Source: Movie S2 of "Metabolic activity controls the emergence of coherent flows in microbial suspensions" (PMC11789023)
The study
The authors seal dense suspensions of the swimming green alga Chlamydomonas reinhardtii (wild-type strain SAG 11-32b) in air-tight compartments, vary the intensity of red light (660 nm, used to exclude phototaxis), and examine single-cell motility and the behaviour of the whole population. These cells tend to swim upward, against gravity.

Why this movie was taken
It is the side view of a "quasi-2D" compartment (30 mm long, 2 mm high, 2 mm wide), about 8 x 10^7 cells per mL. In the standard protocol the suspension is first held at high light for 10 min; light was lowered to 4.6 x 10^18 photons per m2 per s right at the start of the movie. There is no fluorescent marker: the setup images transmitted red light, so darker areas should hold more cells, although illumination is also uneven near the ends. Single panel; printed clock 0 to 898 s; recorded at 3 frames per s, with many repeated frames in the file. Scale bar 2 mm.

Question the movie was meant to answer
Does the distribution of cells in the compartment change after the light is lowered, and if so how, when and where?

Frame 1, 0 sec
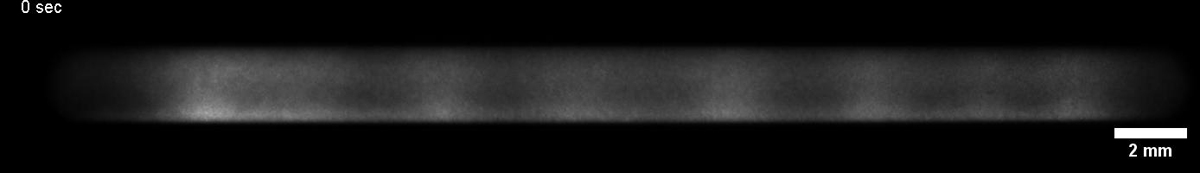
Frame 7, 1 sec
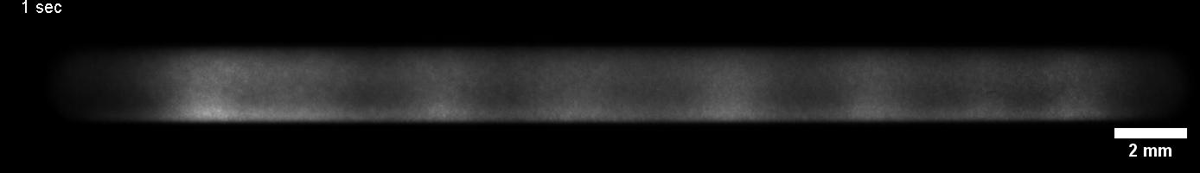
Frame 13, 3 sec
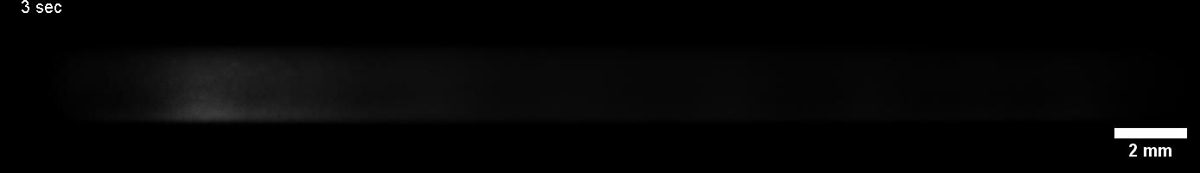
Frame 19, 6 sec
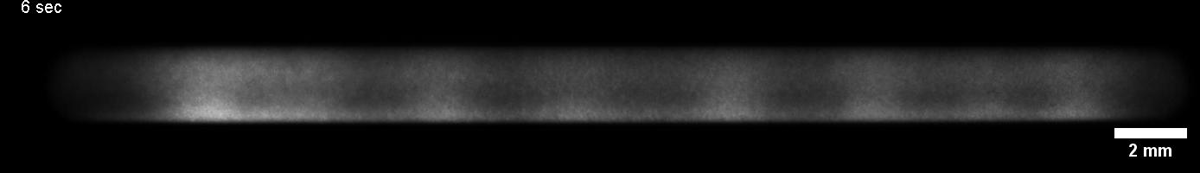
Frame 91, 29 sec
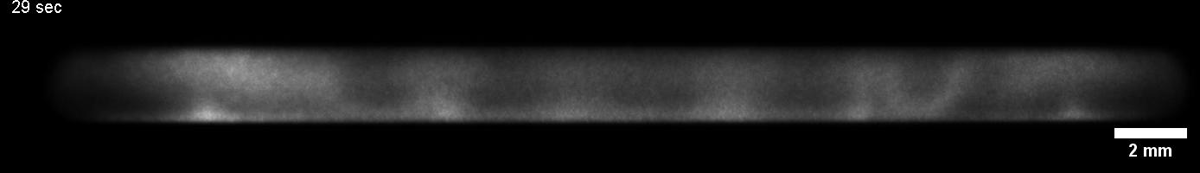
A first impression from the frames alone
Lower light gives finer, sharper plumes rather than weaker convection. Seen: the state inherited from high light has broad, low-contrast zones about 4 mm apart. After dimming the pattern ends as eleven strong, narrow plumes 1.5-2 mm apart with thin sparse columns between them, still present at 898 s. Established: dimming slows this alga in thin sealed compartments (PMC8633776), and weaker upward swimming alone would be expected to weaken bioconvection. Inference: if speed falls, random spreading (about speed squared times reorientation time) falls more than upward drift (about speed), so slower cells could make thinner layers and narrower plumes with a shorter wavelength. A top-enriched layer that was simply still developing could give a similar sequence.

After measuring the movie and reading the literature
Dimmed algae swap broad bands for fine plumes
In one recording, after the light was lowered, a sealed suspension of swimming algae went from faint bands about 4 mm apart to strong, narrow sinking plumes about 1.7 mm apart; the paper already reports and explains the strong plumes, but does not mention the faint bands.

Swimming algae that collect at the top of a chamber make the fluid top-heavy. If the layer is unstable, cells sink in plumes and swim up between them. The first reader saw broad faint zones give way to fine, sharp plumes after dimming, and proposed that slower cells form thinner layers.

The observation holds, in one recording. The repeat distance goes from 3.94 mm at the start to 1.71 mm at the end. In the central region 13 late plumes stand 1.69 +/- 0.17 mm apart, about a quarter as wide near the top as the early bands, and contrast doubles. The early bands are cells, not lamp shape: unchanged by dimming, they later vanish and invert.

The cause cannot be tested here: there is no constant-light control, no light raised again, no speed or oxygen reading. The best account is the paper's own. Cells slow, run time rises, spreading stays constant, and the threshold for instability falls steeply. Constant spreading argues against the first reader's mechanism. Light drops everywhere, yet change enters from both ends and meets in the middle at about 112 s, which fits the paper's oxygen explanation. Two facts fit less well: at this light the paper's cells are barely slowed, and change starts at 20-30 s, well before the paper's 220 +/- 60 s onset, measured in another chamber type. Finer spacing at lower light is already plotted, and among convecting states flow gets slower as light falls, so 'not weaker' holds only across the threshold.

One thing is not in the paper: the faint 4 mm bands. The text calls the high-light state homogeneous from above and free of flow. The bands may be weak live rolls. In the centre, three dense bands sink relative to two sparse ones (0 of 300 shuffles as large), and the bands fade more slowly than the paper's spreading rate predicts (inference). But over all nine bands only 7 of 9, or 6 of 9 in a later window, have the right sign; an earlier tracking attempt saw no upward flow in sparse bands; and the signal is lost at longer lags. Passive leftovers are at least as likely. An idea that old bands fix the new plumes was dropped: 6 of 8 early plumes fit, but 5 of 13 late ones.

The finding is real but largely the source paper's result. A constant-light side view with flow maps would settle the bands.

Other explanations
1. First reader's mechanism (spreading falls faster than drift, so thinner layers and finer plumes): about 7%. FOR: late mean top layer is thinner, though convection alone would do this; quasi-2D spacing falls from about 1.5 to 1.0 mm with dimmer light (Fig. 2A). AGAINST: D = v^2 tau_c/2 is nearly independent of light because tau_c rises as v falls, so D/v should rise.
2. A top-heavy layer still developing, or edge-triggered invasion of an already unstable layer, whatever the light: about 15%. FOR: no constant-light control; early onset (20-30 s); entry from the ends. AGAINST: 10 min at high light before, centre nearly steady until reached, reversibility in the paper.
3. Early bands as uneven illumination: about 3%. AGAINST: they vanish and invert.
4. Early bands as passive leftovers of filling or earlier convection: about 50% for the early state, undecided against live rolls. FOR: slow fading, only about 2 s of pre-dimming record, mixed motion signs. AGAINST: fades too slowly for the paper's D.
5. Spacing fixed by compartment size: unlikely as sole cause. FOR: 4 mm is twice the depth. AGAINST: one chamber shows both 4 and 1.7 mm.

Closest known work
Nearest: PMC11789023 (source; opened): same organism, chamber, dimming, plumes and threshold mechanism. What is left as new: only the 4 mm bands before the plumes, in one recording.
PMC8633776 (opened, passages): same group; dimming and aggregation in 21 um-high chambers, no convection in the passages read.
PMC12806025 (opened, passages): bacterial plumes in closed chambers; spacing rises with depth, falls with density; no light switch, no broad-to-fine change.
PMC10063821 (opened, passages): Euglena spacing under periodic light; driven by phototaxis, excluded here by red light.
PMC8933315 (listed in search, not opened): simulated bottom-heavy squirmers clustering by gyrotaxis.
Lead from memory, not found in my searches: spontaneous reorganisation of Chlamydomonas bioconvection to another spacing (Kage and colleagues, about 2013). It could lower the novelty further.

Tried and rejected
- Fixed-lamp explanation of early bands: rejected.
- Single-peak motion tracking of the early state: uninformative, no upward flow in sparse bands.
- Longer lags for early motion: no signal.
- All nine bands, three time windows, four filters: mixed signs; windows ending at 40-52 s are contaminated by the front in outer bands.
- Old bands as lasting template ('period halving'): dropped. Five hand-picked plumes fit (2% of rigid shifts as good), but all plumes give 6 of 8, then 5 of 13.
- Broad bands in Movie S1: not testable.
- Constant-light control, light raised again, oxygen, single-cell speed: cannot be run on these files.

